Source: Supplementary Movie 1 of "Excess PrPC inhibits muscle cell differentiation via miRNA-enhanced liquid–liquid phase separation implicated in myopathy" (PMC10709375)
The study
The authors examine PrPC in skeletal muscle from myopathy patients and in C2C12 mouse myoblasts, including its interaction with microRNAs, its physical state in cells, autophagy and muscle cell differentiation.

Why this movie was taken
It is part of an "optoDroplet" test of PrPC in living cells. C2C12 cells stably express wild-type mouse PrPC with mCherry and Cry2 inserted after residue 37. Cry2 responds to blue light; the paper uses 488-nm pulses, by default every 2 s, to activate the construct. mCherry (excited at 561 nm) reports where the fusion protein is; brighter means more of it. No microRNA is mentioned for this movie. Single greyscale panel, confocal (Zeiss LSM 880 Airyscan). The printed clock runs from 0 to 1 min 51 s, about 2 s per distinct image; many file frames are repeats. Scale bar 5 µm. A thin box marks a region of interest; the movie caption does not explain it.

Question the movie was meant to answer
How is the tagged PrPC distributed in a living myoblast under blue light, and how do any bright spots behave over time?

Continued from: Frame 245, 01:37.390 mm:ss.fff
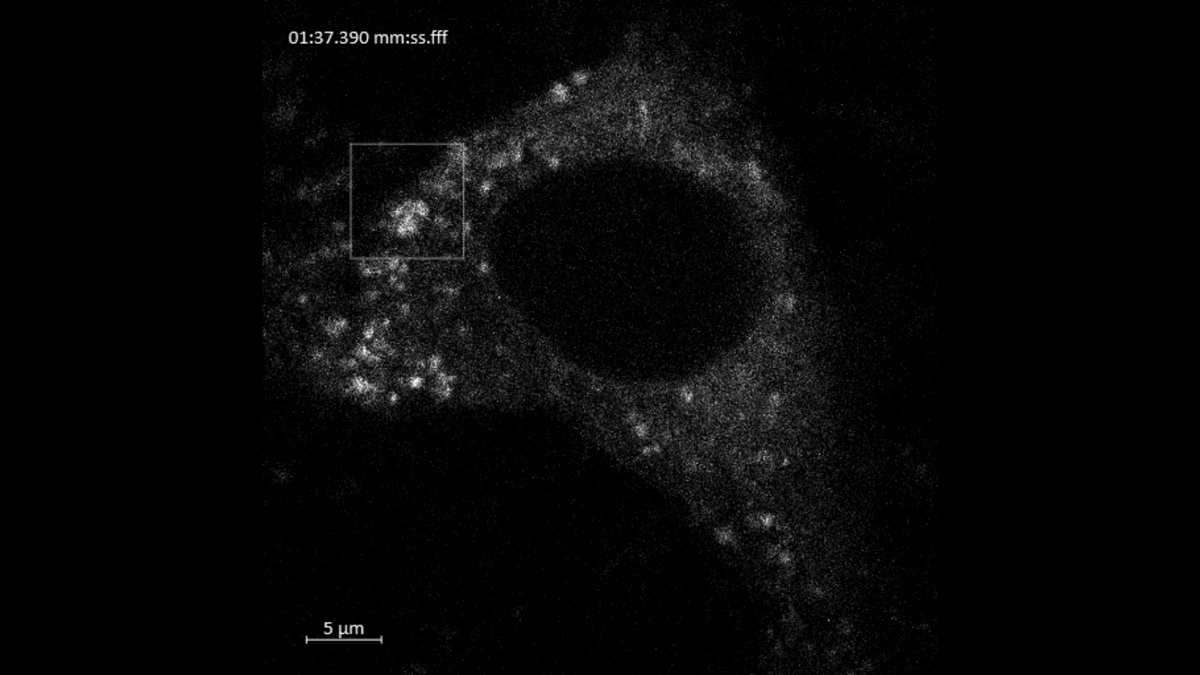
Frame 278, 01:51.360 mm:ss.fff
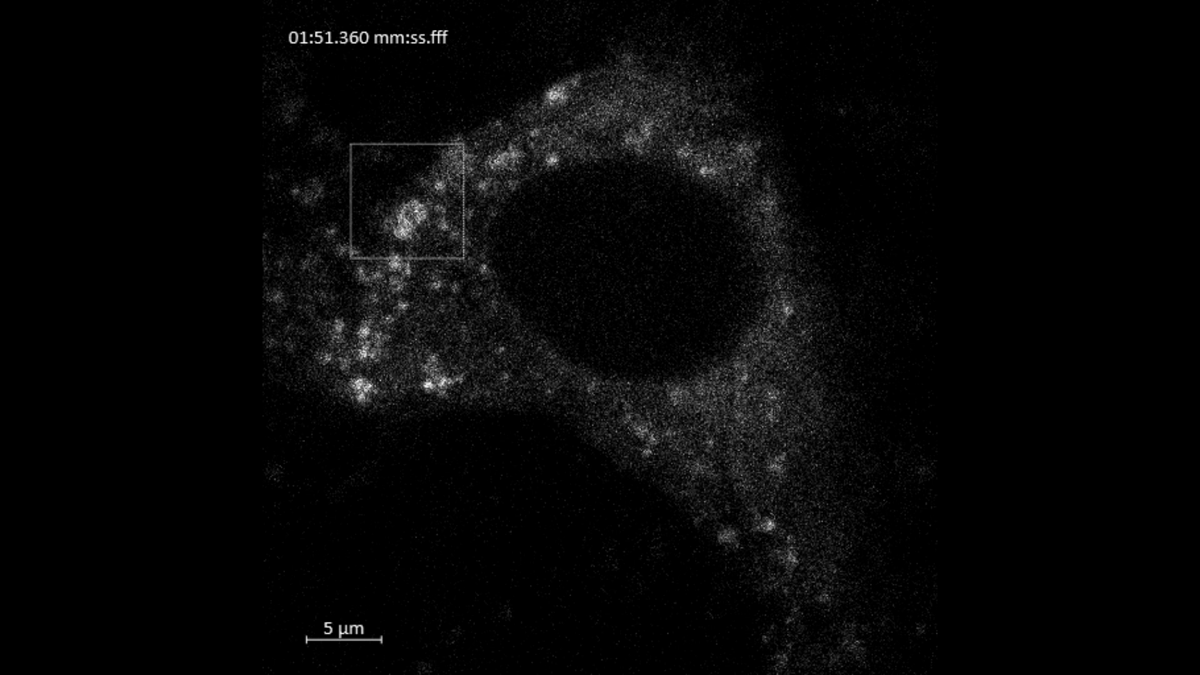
PrPC in the box stays one compact body of about 3 by 2 µm, and its centre fills in: from 97 to 107 s it is as bright as its surround on average, and the slight dip at the end is within the noise. The two bright lobes are still visible at 111 s, about 1 to 1.7 µm apart in most images, and the outline is briefly irregular at 107 s. Its total signal is nearly unchanged from 97 s, so material is being held, not lost. Slow, unfinished coalescence of a viscous condensate would explain this; a packed group of vesicles remains possible.

At the margin, the two puncta join into a streak by 103 s, and by 109 to 111 s one body of roughly 1.8 by 1.4 µm holds nearly all their combined signal, with a small faint remnant beside it. Merging, rather than loss of one from focus, is the simpler reading, and vesicle fusion or droplet fusion would both give it; the same pair joined and parted before, so 8 s together is suggestive only. In the outlying cluster, the bright punctum moves about 0.9 µm toward its neighbour, to roughly 1 µm between centres by 109 to 111 s, but the members still stand out. The thin line above the nucleus is lost by 109 s, so any tubule was temporary.

Diffuse PrPC persists to the end. Without a dark control or organelle markers, the movie cannot show that light made these assemblies or that they are liquid.

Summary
This myoblast keeps PrPC-mCherry-Cry2 in two pools that last from 0 to 111 s: a diffuse cytoplasmic haze and many puncta, both absent from the nucleus. PrPC normally travels through ER, Golgi, plasma membrane and endosomes, while Cry2 oligomers form within seconds of blue light or faster and dissociate over minutes in the dark [PMC5363252]. The puncta are already there at 0 s; their number stays about level, and their contrast against the haze falls slightly. Two kinds of behaviour run side by side. Some bodies are transported: one punctum runs about 3.6 µm along the nuclear rim in the first 13 s, one in the extension jumps about 1.2 µm at 41 to 45 s, and the margin body splits at 29 s, rejoins by 41 s, sheds a dim piece at 61 to 63 s and meets it again at 93 and 103 s. Others join: the two boxed clusters touch at 0 to 9 s, separate from about 13 to 49 s, join by 55 s, spread, and compact after 75 s into one lobed body. Transport and tethering of PrPC-bearing vesicles probably explain the first; viscous or gel-like condensates, or merging vesicles, could explain the second.

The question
The movie answers partly. It shows distribution well: haze plus puncta from 0 to 111 s, densest on one side of the nucleus, with no continuous bright cell border in this plane. It also shows spots that move, link and separate (outlying chain at 37 to 55 s and 71 to 85 s). The authors' caption describes two small condensates fusing gradually into a larger droplet, and the boxed group is the likely pair. From 49 to 97 s its lobes close from about 2.5 to 1.4 µm, the gap between them brightens, the outline smooths and the body shortens from about 5 µm at 61 to 71 s to 2.9 µm, losing only about a tenth of its signal after joining. That supports gradual joining, but two lobes still show at 111 s, so mixing is not shown. The movie does not show that light formed the spots or that they are liquid, because it has no dark baseline, organelle marker or recovery measurement. In the study's companion movies, mCherry alone fills cytoplasm and nucleus evenly, while PrPC-mCherry, labelled without Cry2, already shows haze and puncta near the nucleus; Cry2 clustering is therefore probably not needed for much of the pattern.

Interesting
1. Joining takes tens of seconds in the box, against seconds at the margin, where two puncta join at 103 s into one body that keeps their combined signal. Purified PrP forms liquid droplets through its N-terminal segment [PMC8254114], so viscous droplets are plausible, but two fusing endosomes would look alike. Confidence in joining is moderate to high, in liquid fusion low. LAMP1 or Rab7 labelling, z-stacks and bleaching half of a merged body would test it. A dim centre at 91 to 95 s fills in later and is not good evidence for a hollow body.

2. PrPC bodies stop, start and reverse, with bursts near 0.3 µm/s, and two on the same edge move in opposite directions. I am fairly confident that they are not simply drifting with the cell, and less sure of the carrier. Tubulin or actin co-imaging, nocodazole or latrunculin, and faster z-stack tracking would help.

3. The diffuse pool changes by less than about 10% over 111 s, close to the slow loss of signal from the whole cell, so no sustained light-driven condensation is detectable. Much of it may be ER-enclosed or too dilute to assemble, or light may already have driven assembly to a plateau. Confidence in persistence is high; the cause is a guess. Dark-to-light imaging, a Cry2-mCherry control and an ER marker would separate these.

